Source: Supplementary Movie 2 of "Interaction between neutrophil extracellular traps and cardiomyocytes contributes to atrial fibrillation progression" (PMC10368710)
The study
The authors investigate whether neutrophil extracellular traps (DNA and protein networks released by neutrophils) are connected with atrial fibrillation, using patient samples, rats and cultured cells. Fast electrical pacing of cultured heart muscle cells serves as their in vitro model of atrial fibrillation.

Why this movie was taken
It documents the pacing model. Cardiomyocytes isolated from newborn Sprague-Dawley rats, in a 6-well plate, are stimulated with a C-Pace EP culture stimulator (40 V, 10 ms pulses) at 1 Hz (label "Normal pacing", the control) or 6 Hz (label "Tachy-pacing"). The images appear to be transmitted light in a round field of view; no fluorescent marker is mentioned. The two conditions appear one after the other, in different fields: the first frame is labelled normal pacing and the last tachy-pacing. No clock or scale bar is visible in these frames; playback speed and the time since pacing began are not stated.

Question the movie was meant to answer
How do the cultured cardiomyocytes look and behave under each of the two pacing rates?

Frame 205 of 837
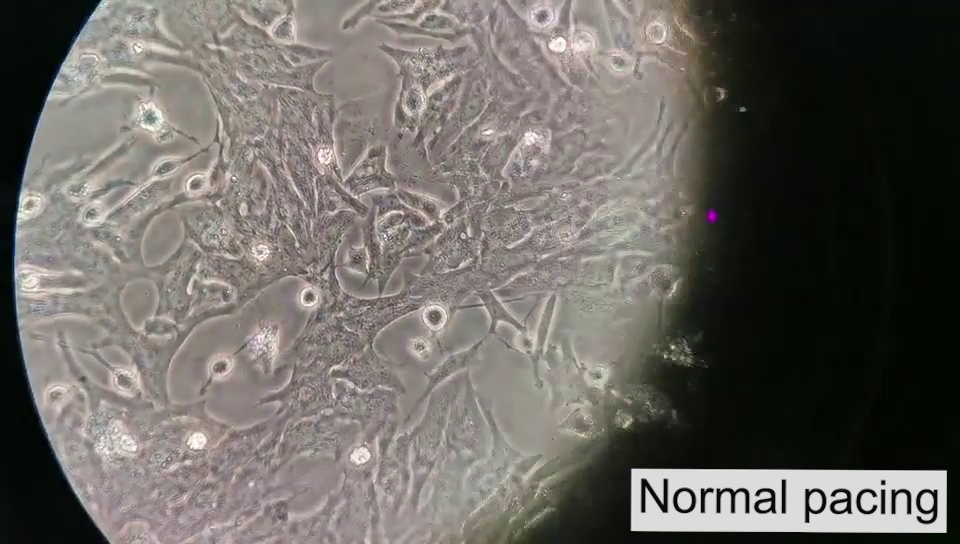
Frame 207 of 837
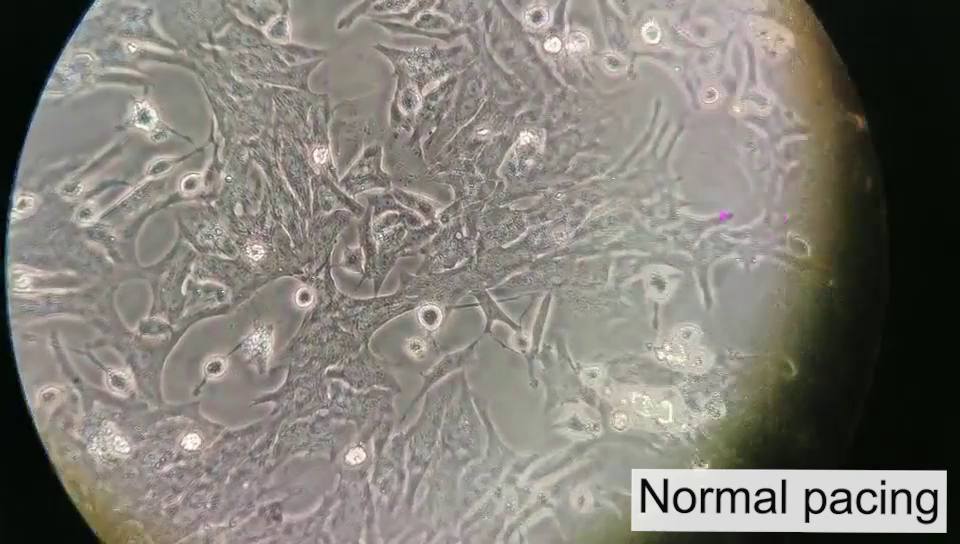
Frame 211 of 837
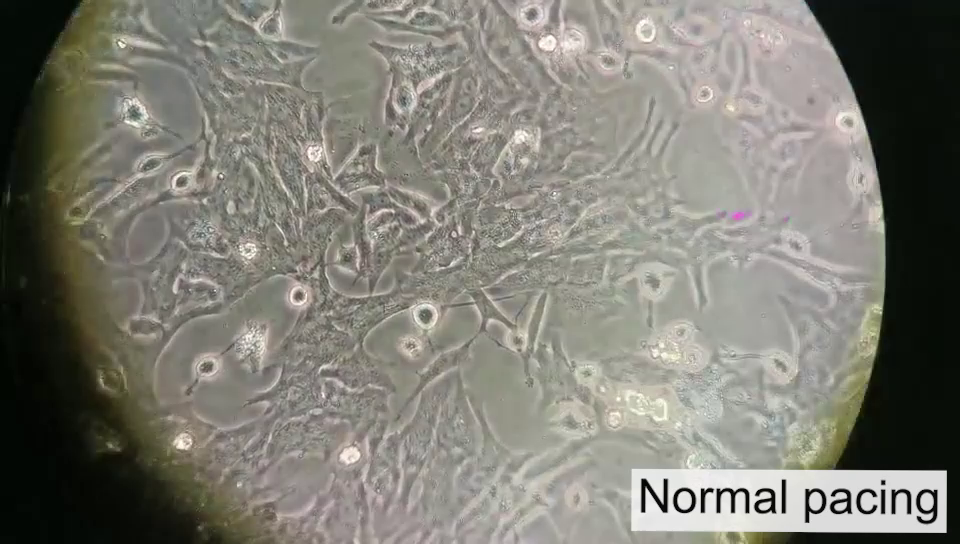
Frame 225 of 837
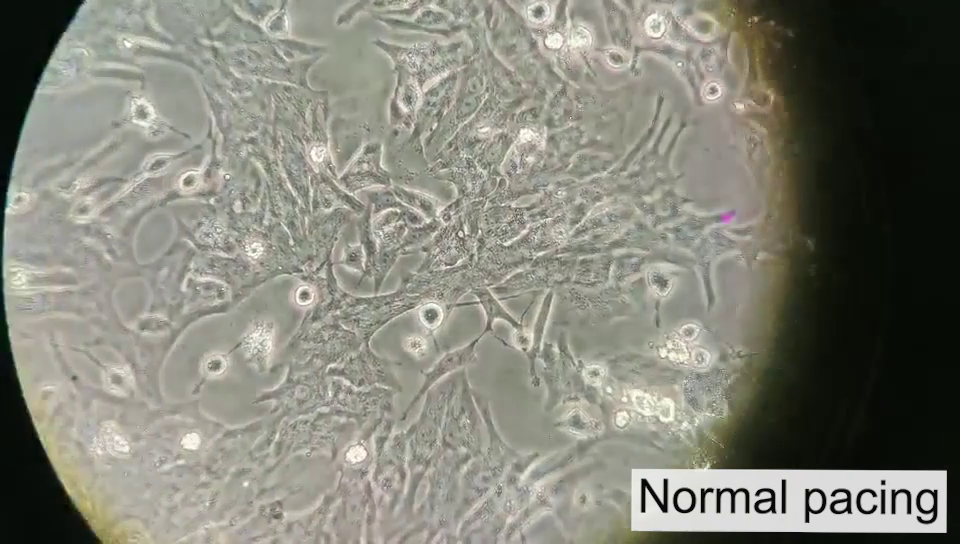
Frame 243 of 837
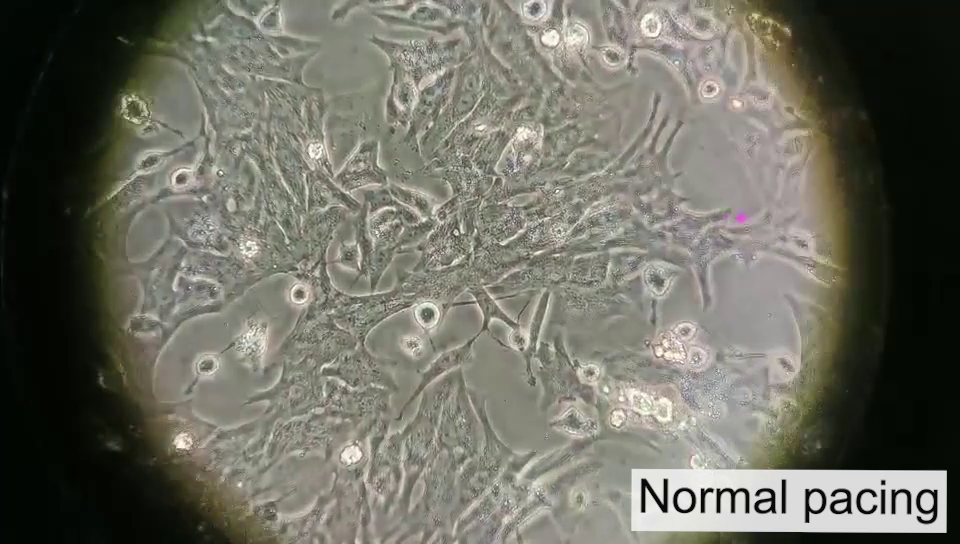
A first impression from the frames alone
The 1 Hz control contains an accidental recovery test that may explain the skipped pulses at 6 Hz. Extra beats fall at different times before the expected pulses. A delay of about 5 frames (beat 159, pulse due near 164) leaves only a shoulder, and a similar delay after beat 250 leaves only slow relaxation. A delay of about 6 frames (369 to 375, 399 to 405) gives a weaker second twitch, and 9 frames (216 to 225) gives a separate twitch after nearly full relaxation. This graded series looks like recovery of excitability and calcium release. Its lower end is close to the 5-frame pulse spacing expected at 6 Hz, so it could explain 2:1 following. There are few events, timing is uncertain by a frame or two, and the fast-paced culture is a different one.

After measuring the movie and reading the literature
Stray beats show weak twitches after early pulses
In the slowly paced dish the heart cells also beat on their own, and the four electrical pulses that came within about a quarter of a second of such a beat gave weak second twitches; this fits slow recovery, and may help explain why the fast-paced dish settles at about three beats a second rather than six.

Two limits come first. No paired-pulse or calcium/voltage test can be run on this film, so the cause is untested. And because pulses come every 30 frames, a short delay after a stray beat always means a long rest before it (rho -0.90); this film cannot separate the two.

What is seen: the 1 Hz dish beats on a 30.24-frame grid and also makes 12 extra beats. In 11 cases a pulse follows an extra beat within 18 frames. In 4 of 4 cases with delays up to 6.8 frames the second twitch is 0.65 or less of a normal one; in 4 of 4 with delays of 10.9 or more it is about 0.8 to 1.0; the 3 between are mixed. Isolated beats fitted the same way show no second twitch, and simulation shows that two-frame sampling does not create the difference. Overall rho is 0.81, p = 0.003. The first reader's smooth grading is weaker: under 10 frames p = 0.15, under 14 p = 0.04 or 0.24 depending on the fit, the frame-254 case coincides with a light surge, pulses 13 and 224 fall low, and one rested beat is itself only 0.7.

The likeliest reading (inference) is that the tissue has not recovered from the previous beat. Motion cannot tell excitability from calcium release or partial capture; pulse 163 looks patchy, 375 and 405 do not.

In the fast dish the mat settles at one beat per 10.28 frames with nothing between. The control's 0.36 at 5.7 frames predicts weak beats there, which are missing late on; the period is also 2% off. But the first 50 frames show small twitches near 5.1 frames apart at a fixed phase (p = 0.0007), absent in inactive sites, and the alternate ones then fade. That argues against a free 3 Hz rhythm and suggests both pulses were answered weakly before every second one failed. It is one clip with large errors.

The paper reports none of this in the text, Fig. 5 or the supplementary text. The limit itself is known: neonatal rat monolayers were captured in 54% at 200 ms and 8% at 150 ms, and in another study stable capture stopped at 3.1 Hz. For these two filmed fields only, the "1 Hz" and "6 Hz" mats contract about 1.7 and 2.9 times a second (inference from counts, weak twitches included), so the labels overstate the difference in beating.

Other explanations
(a) Longer rest before the stray beat, not the short interval, weakens the second twitch. For: rho -0.80. Against: first-twitch size does not predict second-twitch size (rho -0.32, p = 0.37), and the known direction of recovery favours interval. Cannot be separated here; about 0.15.

(b) Only part of the mat is captured at short intervals. For: pulse 163, per-site slope -0.15 to 0.87, field correlation 0.62. Against: pulses 375 and 405 have near-normal fields (0.85-0.86). About 0.4 as a contributor; it is itself a form of incomplete recovery.

(c) Overlap of twitches or sampling artefact. Against: template sum plus simulation. 0.05. Light change remains likely for pulse 254 and possible for 224.

(d) Free 3 Hz rhythm in the fast dish. For: the 2% mismatch, and a 3 Hz run in the control (64-102). Against: early 5-frame twitches at exactly half the later period and in a similar phase (10-39 degrees), phase-fixed p = 0.0007. Lowered to 0.15.

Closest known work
Nearest: PMC3596330 (opened). Same: neonatal rat ventricular monolayers fail to follow near 150-200 ms; spontaneous cycle 399-479 ms. Differs: optical mapping with steady pacing, not motion after stray beats.

PMC5431527 (opened): extra beats between slow pulses, and fastest stable capture 3.1 Hz, in neonatal rat monolayers; optical pacing.
PMC9067505 (opened): planned S1-S2 recovery of calcium release and action potentials in rabbit atrial cells.
PMC4829862 (opened): fast-pacing alternans in fibrotic neonatal rat monolayers, voltage.
PMC4917258 (opened): neonatal rat atrial monolayer model, 1:1 to 125 ms with I_KACh blocked.
PMC5859380 (opened): rate-dependent shortening in adult rat cells.
PMC11666346, PMC12109786: mechanical alternans, openings only.

Left as new: only that this published 1 Hz / 6 Hz AF-model movie contains these stray-beat doublets and an apparent early loss of 1:1 following.

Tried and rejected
Raw frame differences (shake); PCA including the label and field edges (drift). Rejected as evidence: pulse 254 and frames 197-203 (light and masking changes). Separate islands beating in turn: rejected, all regions join both twitches. Fit bias from two-frame sampling: rejected by simulation. A smooth graded curve between 5 and 10 frames: not kept, p = 0.15. Independence of interval from prior rest: tested and failed.

